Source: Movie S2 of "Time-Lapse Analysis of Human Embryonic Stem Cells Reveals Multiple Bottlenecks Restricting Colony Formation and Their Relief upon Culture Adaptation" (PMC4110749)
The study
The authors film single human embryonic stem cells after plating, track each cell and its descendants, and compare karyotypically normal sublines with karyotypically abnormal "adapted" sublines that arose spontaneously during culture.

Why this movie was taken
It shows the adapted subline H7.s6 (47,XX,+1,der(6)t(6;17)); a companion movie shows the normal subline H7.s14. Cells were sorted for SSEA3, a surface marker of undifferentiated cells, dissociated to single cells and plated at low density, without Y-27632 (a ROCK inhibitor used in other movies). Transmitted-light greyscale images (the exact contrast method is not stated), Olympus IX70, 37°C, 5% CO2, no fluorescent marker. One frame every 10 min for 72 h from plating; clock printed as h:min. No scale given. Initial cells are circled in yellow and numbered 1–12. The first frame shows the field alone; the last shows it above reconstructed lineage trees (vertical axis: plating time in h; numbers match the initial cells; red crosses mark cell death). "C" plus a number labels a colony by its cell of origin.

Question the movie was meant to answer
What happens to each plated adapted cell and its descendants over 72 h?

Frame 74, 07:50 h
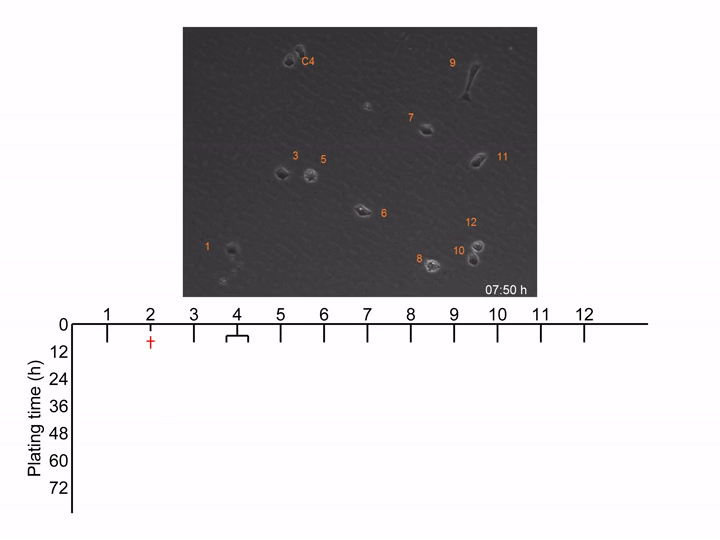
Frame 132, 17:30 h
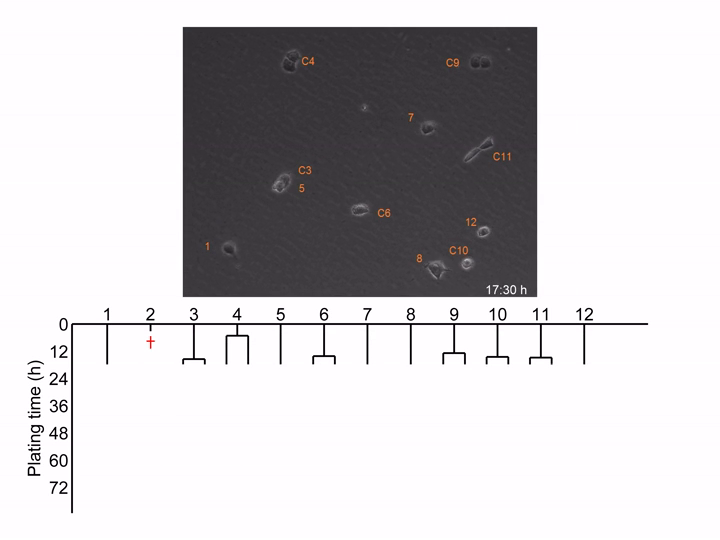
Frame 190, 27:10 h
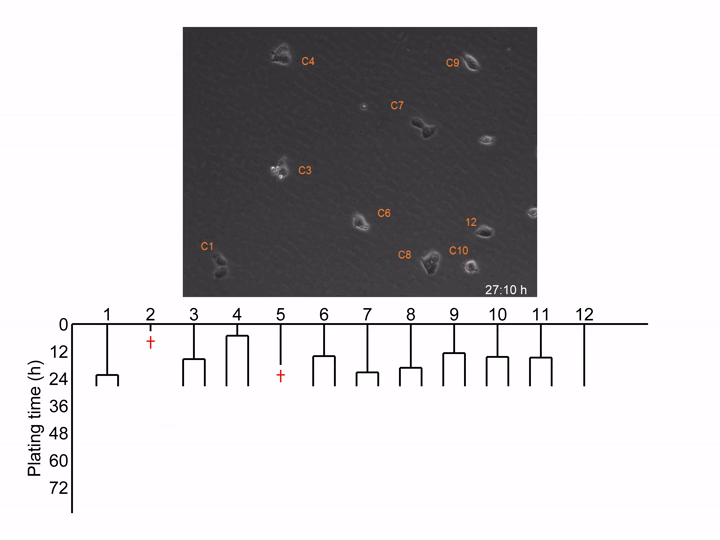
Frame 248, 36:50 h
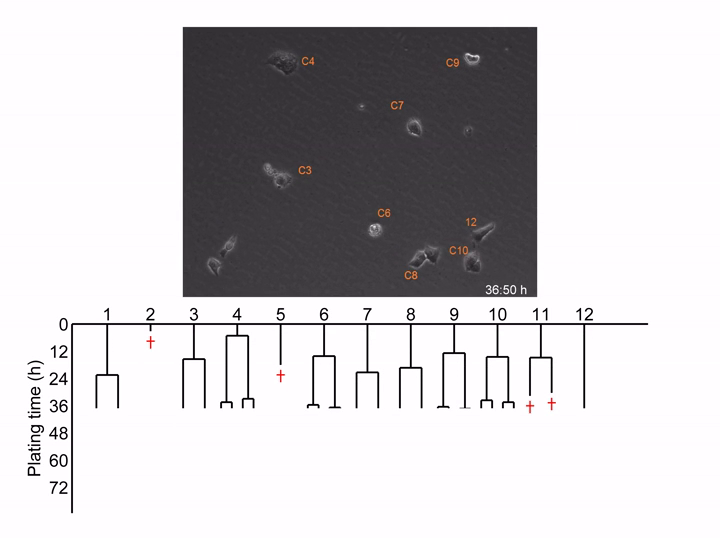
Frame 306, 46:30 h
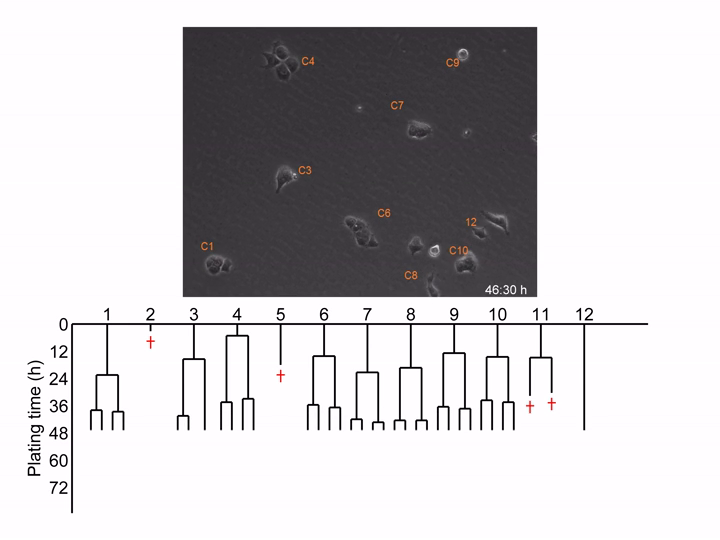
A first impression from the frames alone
Founder 5's corpse seems to vanish into C3, then beads appear about 9 h after its scored death. Seen: founder 5 is a rounded body pressed on C3 at 17:20 h and is scored dead at 18:00 h. From 19:30 to 26:10 h C3 is one lumpy body, with a round lobe within its outline at 26:10 h and few separate fragments. Bright beads stand out at 27:10 h, shift around C3 until about 43 h, and are reduced to a small bright dot by 45:40 h. Inference: possibilities include partial engulfment of the dying cell (efferocytosis or cell-in-cell entry) followed by release and clearance, a rounded founder 5 that fragmented later than scored, or C3's own blebbing. C3's first daughter cycles are also among the longest (about 25 and 32 h), and its older pair cycles faster once the beads have gone, so a corpse load could slow the cycle. This is only one case.

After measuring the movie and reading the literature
Cell scored dead 9 hours before visible death
In one cell cluster, a stem cell that the authors marked as dead at 18 hours left no visible corpse then, and a cell in that cluster broke into bright fragments only at about 27 hours, so the apparent swallowing and release of a corpse is more likely a scoring problem, though which cell died could not be tested.

The decisive test, which cell died, could not be run: there is no dye or label, and nuclei in the cluster cannot be counted. What follows concerns one event.

Founders 3 and 5 met at about 13:30-14:00. Founder 3 divided at about 15 h, with founder 5 a ringed, phase-bright ball against it. The authors end founder 5 at 18:00. The first reader noticed that no corpse followed and that beads appeared nine hours later.

That sequence is real. Between 17:30 and 18:30 the ball loses its round outline and becomes a granular area joined to C3. No shrunken or beaded corpse is seen. At 26:30 the granular part contracts, and by 27:00 it is a group of bright bodies beside a dark, intact cell. Very bright pixels average 1.3 per frame just after 18:00 and 16-17 after 27:00, on a constant background. The bodies ride on C3 until about 53 h, later than first stated. No cross is added at 27 h.

How do other scored deaths look? Sixteen of 24 judgeable crosses in three movies come with rounding, beading or collapse within about 30 minutes; in none of the 24 does a flattened cell break up hours later. A C12 daughter touching its sister closely resembles C3 at 27 h. But within this movie the match is only 5 of 11: four C9 cells were crossed together with no change in a long-rounded clump, and two C1 crosses are ambiguous. Scoring here is therefore loose, which makes an error plausible but stops me using the cross as a precise clock.

The simplest account is that founder 5 flattened alive into the cluster and was called dead when no longer distinct, and that it, or a C3 daughter, died at 27 h. The cause of the mis-score is inference: lineages were partly automatic and partly manual, with a segmenter for non-overlapping objects. I put this at about 72%.

Engulfment followed by release is known for embryonic stem cells in other hosts, but no lasting vacuole and no corpse before the merger is seen here. I give it under 10% for the full cell-in-cell version. Slowing of C3's cycle is not supported: only one of its two cycles exceeds the other seven lineages, and corpse-free C4 took 28-29 h.

If right, one death time in Fig. 2B is about 9 h early, or one daughter death in lineage 3 is missing. The paper plots the death but does not discuss the event. A nuclear label would settle it.

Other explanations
1. Dying founder 5 engulfed by C3 and later released (efferocytosis or entosis): about 10%. For: merged outline, few fragments outside, a round lobe inside the outline at 26:10, bright specks within C3 after 54 h. Against: no corpse at 18:00; the lobe lasts one frame; beads form by contraction of the granular part, as in the C12 death. Untested: needs membrane labels. 2. Founder 5 truly dead at 18:00 and lying flat against C3 until fragments showed: about 10%. For: granular look at 18:00-18:40. Against: corpses elsewhere are compact, refractile or small ghosts. 3. Blebbing of healthy C3 cells: about 3%. Against: bodies detach, one lyses, the group persists about 26 h. 4. Focus or exposure artefact: under 2% (flat background). The remainder is unresolved. 5. Separate claim, corpse load slows C3's cycle: not supported. One of its two cycles (33 h) exceeds the other lineages; the other (25 h) does not; corpse-free C4 also cycled faster in its next generation; parentage is uncertain.

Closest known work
Nearest: PMC6414319 (opened, passages): hESC show survivable dynamic blebbing distinct from apoptotic blebbing after plating; same cell type, and a reason a live blebbing cell could be called dead; differs in being observed in the first hours after plating, with caspase and mitochondrial dyes. PMC5101832 (opened, passages): embryonic stem cells enter mesenchymal cells by entosis and can divide, be degraded or be released; same sequence as the engulf-release idea, but heterotypic and labelled. PMC8443275 (opened, passages): variant hPSC eliminate wild-type neighbours by compression and apoptosis; here all cells are one adapted subline. PMC4110749 (source, opened). PMC5505699 and PMC11390485: abstracts only. What is left as new: nothing biological; only a possible scoring error in one lineage.

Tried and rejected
Went against my reading: in this movie only 5 of 11 judgeable crosses coincide with a visible change; the four C9 crosses and two C1 crosses do not, so the probability was lowered from about 80%. An earlier count of 11 of 11 for Movie S1 was wrong; it is 10 of 12. Bright-pixel score as a death clock: rises clearly for C12 and C3, but is weak or confounded for founder 2, C11 and C1, and mitotic rounding raises it too (peaks near 15 and 40 h); timing there rests on images. Area as a test of a lost cell: weak; tracks of 3 and 5 merged, so one frame gives the separate values. Nuclear counting in C3 at 18-46 h: not reliable; some frames after 27 h show only one obvious nucleus, which sits awkwardly with the tree's two living daughters and slightly favours a C3 daughter as the dying cell or an error of parentage.

